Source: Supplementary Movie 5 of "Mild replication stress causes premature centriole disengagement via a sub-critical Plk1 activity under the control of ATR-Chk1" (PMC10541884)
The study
The authors use low doses of the DNA polymerase inhibitor aphidicolin to cause mild replication stress in untransformed human hTERT-RPE1 cells, add inhibitors of cell-cycle and DNA damage response kinases, and study the centrosome cycle and cell division.

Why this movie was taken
It is the combined treatment, aphidicolin plus the Wee1 kinase inhibitor PD0166285 (Wee1i-1), in a set that also has DMSO, aphidicolin alone and Wee1 inhibitors alone. Wee1 normally restrains Cdk1 and so entry into mitosis. Cells stably express EB3-GFP (green, used to mark the mitotic spindle) and H2B-mCherry (red, DNA). Single panel, wide-field fluorescence with a 60x objective, z-slices 2 µm apart; how the slices were combined for display is not stated. One frame every 3 min, 38 frames; the printed clock (h:min) runs from 00:00 to 01:51. Scale bar 5 µm.

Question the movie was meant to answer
With both drugs present, what form does the spindle take as the cell goes through mitosis, and how do spindle and DNA change over time?

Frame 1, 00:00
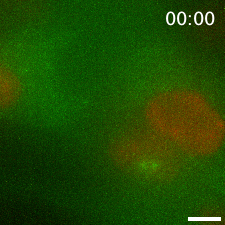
These human RPE1 cells normally copy their DNA and duplicate their centrosome once per cycle. In late G2 the two centrosomes move apart and nucleate more microtubules, and after nuclear envelope breakdown they form the poles of a bipolar spindle. EB3-GFP binds growing microtubule plus ends, so it brightens where many microtubules are growing, while H2B-mCherry reports chromatin compaction and position. Aphidicolin slows replication forks, a stress that would normally delay mitosis, in part through Wee1's inhibitory phosphorylation of Cdk1. PD0166285 weakens that brake, so a cell might enter mitosis with incompletely replicated DNA or a mistimed centrosome cycle. The test is whether it still builds two poles.

The cell of interest is probably in late G2 or at the start of prophase. Its EB3 is concentrated in two neighbouring patches about 2 µm apart, beside or over a faint, blurred nucleus, most likely centrosomal asters that have begun to gain microtubules but have barely separated. Its H2B is diffuse with no resolved chromosomes, although being out of focus could hide early condensation. No spindle is visible, and the number of centrosomes or centrioles cannot be counted. The larger neighbouring nucleus has smooth, uncondensed chromatin, as in interphase.

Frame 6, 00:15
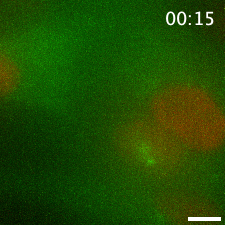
The cell still has its centrosomal microtubule arrays close together, and they have not begun the sustained separation that would set up opposite spindle poles. The two EB3 patches come together into one compact focus by 00:03, stay that way through 00:09, broaden at 00:12 and are distinct again at 00:15. They are still only about 2 µm apart, now lying along a different axis over the nucleus. This fits two centrosomes that move and turn as a pair, perhaps still joined by their linker, before the kinesin Eg5 pushes them apart. One patch passing above the other would also look like merging, so true contact is not shown.

The H2B remains diffuse and the nucleus keeps its outline, so neither condensation nor nuclear envelope breakdown is evident. EB3 brightness varies without a sustained rise, so the earlier suggestion that the asters were already gaining microtubules is not supported yet. G2 now seems likelier than prophase, and any premature push from Wee1 inhibition has not yet produced visible mitosis.

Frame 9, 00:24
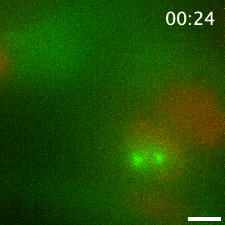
The cell has probably begun its mitotic microtubule programme, so prophase or very early prometaphase now fits better than the G2 I favoured at 00:15. At 00:18 and 00:21 EB3 forms one compact focus inside a growing haze. By 00:24 it has become two much brighter foci about 3 µm apart, each with its own halo of growing plus ends. In normal mitotic entry, Cdk1 and Plk1 enlarge the pericentriolar material so that each centrosome nucleates more microtubules, and Wee1 inhibition would favour that switch. The neighbouring nucleus is at its most blurred here, so sharper focus is unlikely to explain the brightening.

The two asters remain close, and the step from 2 to 3 µm could partly be rotation into view, so Eg5-driven separation is only a guess. H2B is still dim, but by 00:24 it is no longer even: it draws back from the asters and curves around them as a brighter, hook-shaped border. Chromatin is therefore probably being reorganised and perhaps condensing next to the new asters, although no single chromosomes are resolved and envelope breakdown is undecided. Microtubule growth has risen visibly before wide pole separation, and no bipolar spindle is established yet.

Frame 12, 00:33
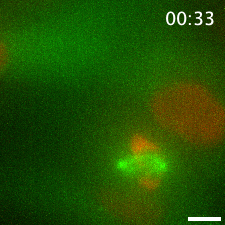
The cell is now in prometaphase and has built a short spindle with two main poles, inside a loop of condensed chromatin. The EB3 foci move from about 3 µm apart to 4 µm at 00:27 and 6 µm at 00:30, then hold that distance to 00:33, while growing plus ends fill the space between them in a slightly arched bundle. Eg5 sliding antiparallel microtubules apart probably drives this, so the separation I left as a guess at 00:24 is now supported.

H2B changes from haze to a compact hook by 00:27, so the chromosomes have condensed. By 00:30–00:33 it forms an uneven loop with a hollow centre: one large mass, one smaller mass across the spindle from it, and thinner arcs joining them. The spindle passes through or across this loop, which implies that the nuclear envelope has broken down, probably around 00:24–00:27. In other work, chromosomes gather along the spindle surface into an equatorial ring before they become bi-oriented (PMC5832872), and a tilted ring of that kind would look like this. The chromatin lies beside the spindle and not toward its poles, so this is not anaphase.

Most of the chromatin sits on one side of the loop, and one pole is broader than the other. Tilt could explain that, or an unresolved extra focus, so bipolarity is provisional.

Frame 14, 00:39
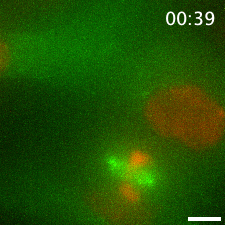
The cell keeps a two-pole prometaphase spindle and turns it together with its chromosomes, rather than lengthening it. The EB3 poles stay about 6 µm apart while their axis swings by nearly 30° over 6 min, and the line joining the two H2B masses swings by a similar angle. This fits chromosomes already coupled to the spindle. In other human cells, cortical dynein pulls on astral microtubules to turn spindles, which is likely here, although the whole rounded cell could have turned.

The chromatin loop closes in view. Its hollow is still visible at 00:36, but by 00:39 a single narrow H2B strand joins the two masses across the EB3-poor zone between two clearer half-spindles, and the masses come slightly closer, to about 5 µm. A chromosome ring turning edge-on would do this. A forming plate would too, but most H2B stays in the two end masses and the middle is thin, so no tight metaphase plate is present.

One pole remains broader, now with a brighter outer spot, so a second focus there is neither shown nor excluded. Anaphase has not begun.

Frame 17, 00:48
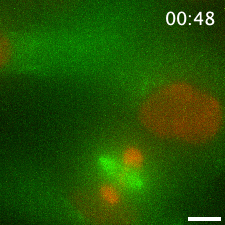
The cell holds a two-pole prometaphase spindle while its main chromatin masses move outward at the spindle equator, so a compact metaphase plate is not forming. The EB3 poles stay about 6 µm apart and their earlier swing has largely stopped, so antiparallel sliding and opposing inward forces are probably near balance. The H2B masses go from about 5 to 6.5 µm apart, become rounder and more nearly equal, and now lie almost at right angles to the pole axis. Separation in that direction is not anaphase, and the gathering I inferred at 00:39 has reversed.

The H2B strand between the masses persists but is stretched thinner as they part. An edge-on chromosome ring that widens still fits. Another possibility is that many chromosomes lack stable attachments and are being pushed off the spindle, leaving a few chromosomes or drawn-out chromatin across it. In HeLa cells, another Wee1 inhibitor causes premature mitosis in which centromeres and kinetochore proteins cluster away from the main chromosome mass (PMC5650293), but kinetochores are unmarked here.

Both half-spindles now taper similarly, which favours bipolarity but does not count centrosomes.

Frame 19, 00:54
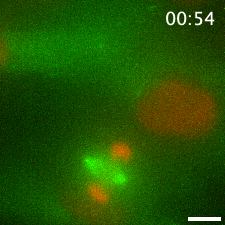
The cell is still in prometaphase, and it loses the last visible chromatin link across its spindle. At 00:51 a single thin H2B thread still runs between the two masses; by 00:54 it is gone and only the masses remain, about 7 µm apart across the equator. The thread may have been pulled into one mass, broken, or moved out of focus. EB3 runs almost continuously from pole to pole, so microtubules fill the space a metaphase plate would occupy. An edge-on ring should still show a line of H2B there, so exclusion of chromatin from the spindle now seems likelier than a forming plate, though out-of-focus near and far sides could hide a sparse ring.

The EB3 poles lie only about 5–6 µm apart, so the spindle is no longer than before. Its axis tips by roughly 10° at 00:51 and swings back by 00:54, while the line joining the H2B masses barely turns. This hints at looser coupling than at 00:39, or at poles moving in and out of focus.

About half an hour after the inferred envelope breakdown, there is still no anaphase. Unattached kinetochores probably keep the spindle checkpoint active, but neither is marked here.

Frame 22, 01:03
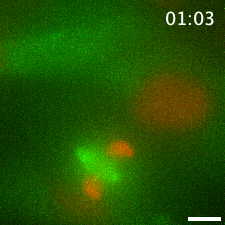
The cell is stalled in prometaphase: it maintains a two-pole spindle but does not bring its main chromatin masses into it. The EB3 poles stay about 5.5–6.5 µm apart, and growing microtubules form a nearly continuous bar between them, so opposing spindle forces are probably still balanced. The H2B masses remain about 7 µm apart on either side of that bar, with no thread between them. They bend and change outline, most clearly at 01:00 and 01:03, but neither moves toward a pole or enters the spindle. The masses could be reshaped by microtubules pushing on chromosome arms, or simply be turning in view.

The spindle axis and the line joining the masses both turn slightly the same way, by under 10°, which weakens the looser coupling I suggested at 00:54.

Roughly 35–40 min have passed since the inferred envelope breakdown. The DMSO cell filmed in the same set starts anaphase about 20 min after entry, but the cell given this Wee1 inhibitor alone takes about 45 min and still forms a plate. The delay could therefore come from Wee1 inhibition itself, through a checkpoint or prolonged Cdk1 activity; the missing plate is what sets this cell apart from those two. EB3 dips by less than a tenth at 01:03, too little to show spindle disassembly.

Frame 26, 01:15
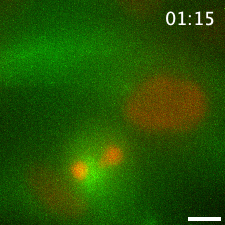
The cell no longer shows a clear two-pole spindle, and its chromatin masses move inward rather than segregating. The EB3 bar shortens from 01:06, and by 01:12 it is one compact, nearly round patch between the H2B masses with no resolved poles. Its total EB3 signal hardly falls up to 01:15, so the cell is not yet losing its growing microtubules. The spindle is therefore probably tipping end-on, or its poles are closing together, rather than disassembling; the view cannot separate these two.

The H2B masses turn together by about 30° and close from about 7 to 5 µm, becoming smaller and rounder. At 01:15 the EB3 patch is slightly elongated along a new axis that has turned the same way, so the two probably remain coupled. If the spindle were end-on, an intact chromosome ring should encircle it; two separate masses persist instead, which favours exclusion. At 01:15 one mass extends a short H2B tongue toward the microtubules, possibly chromosomes being drawn in. Neither anaphase nor nuclear re-formation is evident.

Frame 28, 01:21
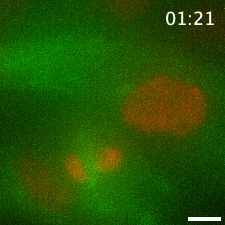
The cell is probably starting to leave mitosis without having segregated its chromosomes in a visible anaphase. EB3 between the chromatin masses falls by about a fifth in each 3 min from 01:15, while the surrounding cytoplasm keeps its signal. In the DMSO and Wee1-inhibitor-only cells filmed in the same set, spindle EB3 drops sharply in this way as anaphase starts, so a fall in Cdk1 activity fits. The remaining EB3 stretches into a band about 5.5 µm long that lies between the masses and at right angles to the line joining them. It could be the remnant of the old spindle, which lay across the masses in the same way, or a broad midzone. No poles are resolved.

The two H2B masses come within about 4 µm at 01:18, still compact, then return to about 5 µm by 01:21 as smooth ovals. Their peak brightness falls by a quarter or more while their total H2B hardly changes and the neighbouring nucleus sharpens, as expected if the chromatin begins to decondense. There is no sustained segregation yet. The H2B tongue seen at 01:15 is absorbed into its mass, which weakens the idea that chromosomes were being drawn into the spindle. If exit is real, the excluded masses could become two separate nuclei. Neither nuclear envelopes nor a cleavage furrow can be seen.

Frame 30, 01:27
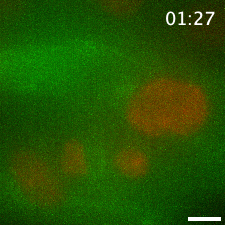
The cell now looks as if it is leaving mitosis, with its two chromatin masses becoming nucleus-like bodies that move apart. Their centres go from about 5 µm apart at 01:21 to 7 µm at 01:24 and 8.6 µm at 01:27, so the separation is now sustained. Most of the movement comes from the mass nearer the large neighbouring nucleus.

Both masses also swell and dim, while that neighbour stays similarly sharp, so chromatin decondensation is more likely than defocus alone. One mass keeps a denser spot, suggesting uneven decondensation.

The EB3 band fades to a faint haze between the masses, with no poles and no microtubule bundle linking them. They separate roughly across the former pole axis, at about 0.6 µm/min. Kinetochore fibres shortening toward the poles seen earlier could not move them that way. Cell respreading or cytokinesis may be carrying them apart, but no furrow, midbody or nuclear envelope is visible. Two nuclei may be forming; equal chromosome segregation is not shown.

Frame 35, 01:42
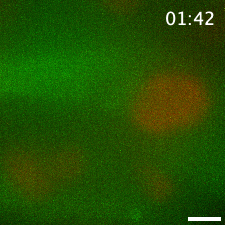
The cell has probably finished mitotic exit, and its two chromatin bodies now behave like the nuclei of daughter cells spreading apart. Their centres go from about 8.6 µm apart at 01:27 to 10 µm at 01:33, then faster to about 13.5 µm at 01:42. Most of the movement comes from the same body as before, while the other stays beside a third nucleus. Nuclei sharing one cytoplasm usually stay closer, so this favours cytokinesis, but without a visible furrow or midbody a binucleate cell remains possible.

The last EB3 haze between the bodies is barely detectable after 01:33, consistent with completed spindle disassembly and no detectable central spindle. Their H2B becomes faint, and the dense spot fades after 01:36. The bodies keep nearly the same width while their total H2B signal falls by about half, and the large neighbouring nucleus blurs, so most of this fading is probably loss of focus and further decondensation is not shown. A small EB3 focus lies ahead of the moving body, but it has been there since about 01:03, when both spindle poles were still visible more than 8 µm away. It is therefore most likely a centrosome of a neighbouring cell. Equal segregation remains unshown.

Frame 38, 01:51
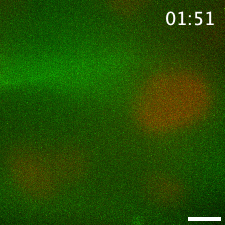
The two chromatin bodies have almost stopped moving apart, as daughter nuclei do once cells have respread. Their centres gain only about 1 µm over these 9 min, nearly all of it by 01:45, against about 3.5 µm in the previous 9 min. The body that had been moving becomes rounder and fainter but no wider, so nuclear growth is not shown and its dimness mostly reflects poor focus. No microtubules reappear between the two.

The EB3 focus near that body persists about 6 µm from it, so it is a real microtubule-organising site, probably a neighbour's centrosome. The EB3-rich band beyond the large neighbouring nucleus narrows; it lies well away from the followed cell and is probably cytoplasm of another cell.

Overall, the cell made a mainly two-pole spindle inside a chromatin loop. The loop gave way to two masses flanking the spindle, without a clear metaphase plate or visible anaphase, and the masses ended as two nucleus-like bodies. Chromatin exclusion best explains this, but cytokinesis, equal segregation and centrosome number remain unshown.

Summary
In RPE1 cells, two centrosomes normally become opposite spindle poles, and kinetochore attachments align chromosomes before anaphase. Here, paired EB3 foci stay within about 2 µm over diffuse H2B until 00:15. By 00:24 they brighten and separate, probably as mitotic kinases increase microtubule nucleation, while H2B curves around them. H2B condenses into a hook by 00:27 and a hollow, uneven loop by 00:30–00:33, around a short spindle with two main poles 6 µm apart. The loop closes to a strand by 00:39, the strand thins to a thread and is gone by 00:54, and two H2B masses then flank the spindle about 7 µm apart until 01:03. Poor attachment may hold the cell in prometaphase, but kinetochores are unmarked.

From 01:06 the spindle shortens in view without losing EB3. From 01:15 EB3 falls quickly, as it does at anaphase onset in the control cells, and by 01:21 a weak band remains between smooth H2B ovals. These swell, dim and separate, from 5 µm apart at 01:21 to 13.5 µm at 01:42 and 14.5 µm at 01:51, as nuclei of an exiting cell might. Chromatin exclusion is the best explanation. An anaphase hidden by tilt around 01:06–01:21 remains possible, although only the same two masses are seen throughout.

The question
The movie answers this partly. With both drugs, two close EB3 foci become a spindle with two main poles (00:30–00:33), which rotates and persists until about 01:03. It shortens to a patch by 01:12, loses EB3 from 01:15 and is gone by about 01:33. No lasting multipolar spindle appears, whereas the cell filmed with aphidicolin alone shows four separate EB3 foci at mitotic entry. One pole is broad at 00:33 and carries a brighter outer spot at 00:39, so a transient extra pole is possible but unresolved. Chromatin condenses into a loop, then flanks the spindle without a clear plate, then becomes two separating bodies (01:21–01:51). The DMSO and Wee1-inhibitor-only cells both form a plate. Tilt and blur leave anaphase and equal segregation undecided, and one cell per treatment cannot assign these features to the drug combination.

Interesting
1. A chromatin loop gives way to two masses flanking the spindle, and the last thread between them disappears at 00:51–00:54. This could be chromatin exclusion after mitosis with under-replicated DNA, or an edge-on ring too sparse to resolve. Confidence in exclusion is moderate. Confocal stacks with CENP-A or CREST and EdU labelling would show whether centromeres stay on the spindle while chromosome arms lie outside.

2. The spindle appears short, at about 6 µm between poles, against about 10 µm in the DMSO cell and 7–9 µm once elongated in the cell given this Wee1 inhibitor alone. Weak kinetochore fibres or altered force balance could cause this, but tilt could too, so confidence is low. Measuring pole distance in three dimensions with a centrosome marker, in many cells of each treatment, would test it.

3. The two bodies separate roughly across the former pole axis without a visible bundle of EB3 linking them. This could be mitotic exit without anaphase, or division after an unseen rotation. I am confident of the movement, not its cause. Imaging cyclin B1, a membrane marker and kinetochores in full stacks would distinguish these.

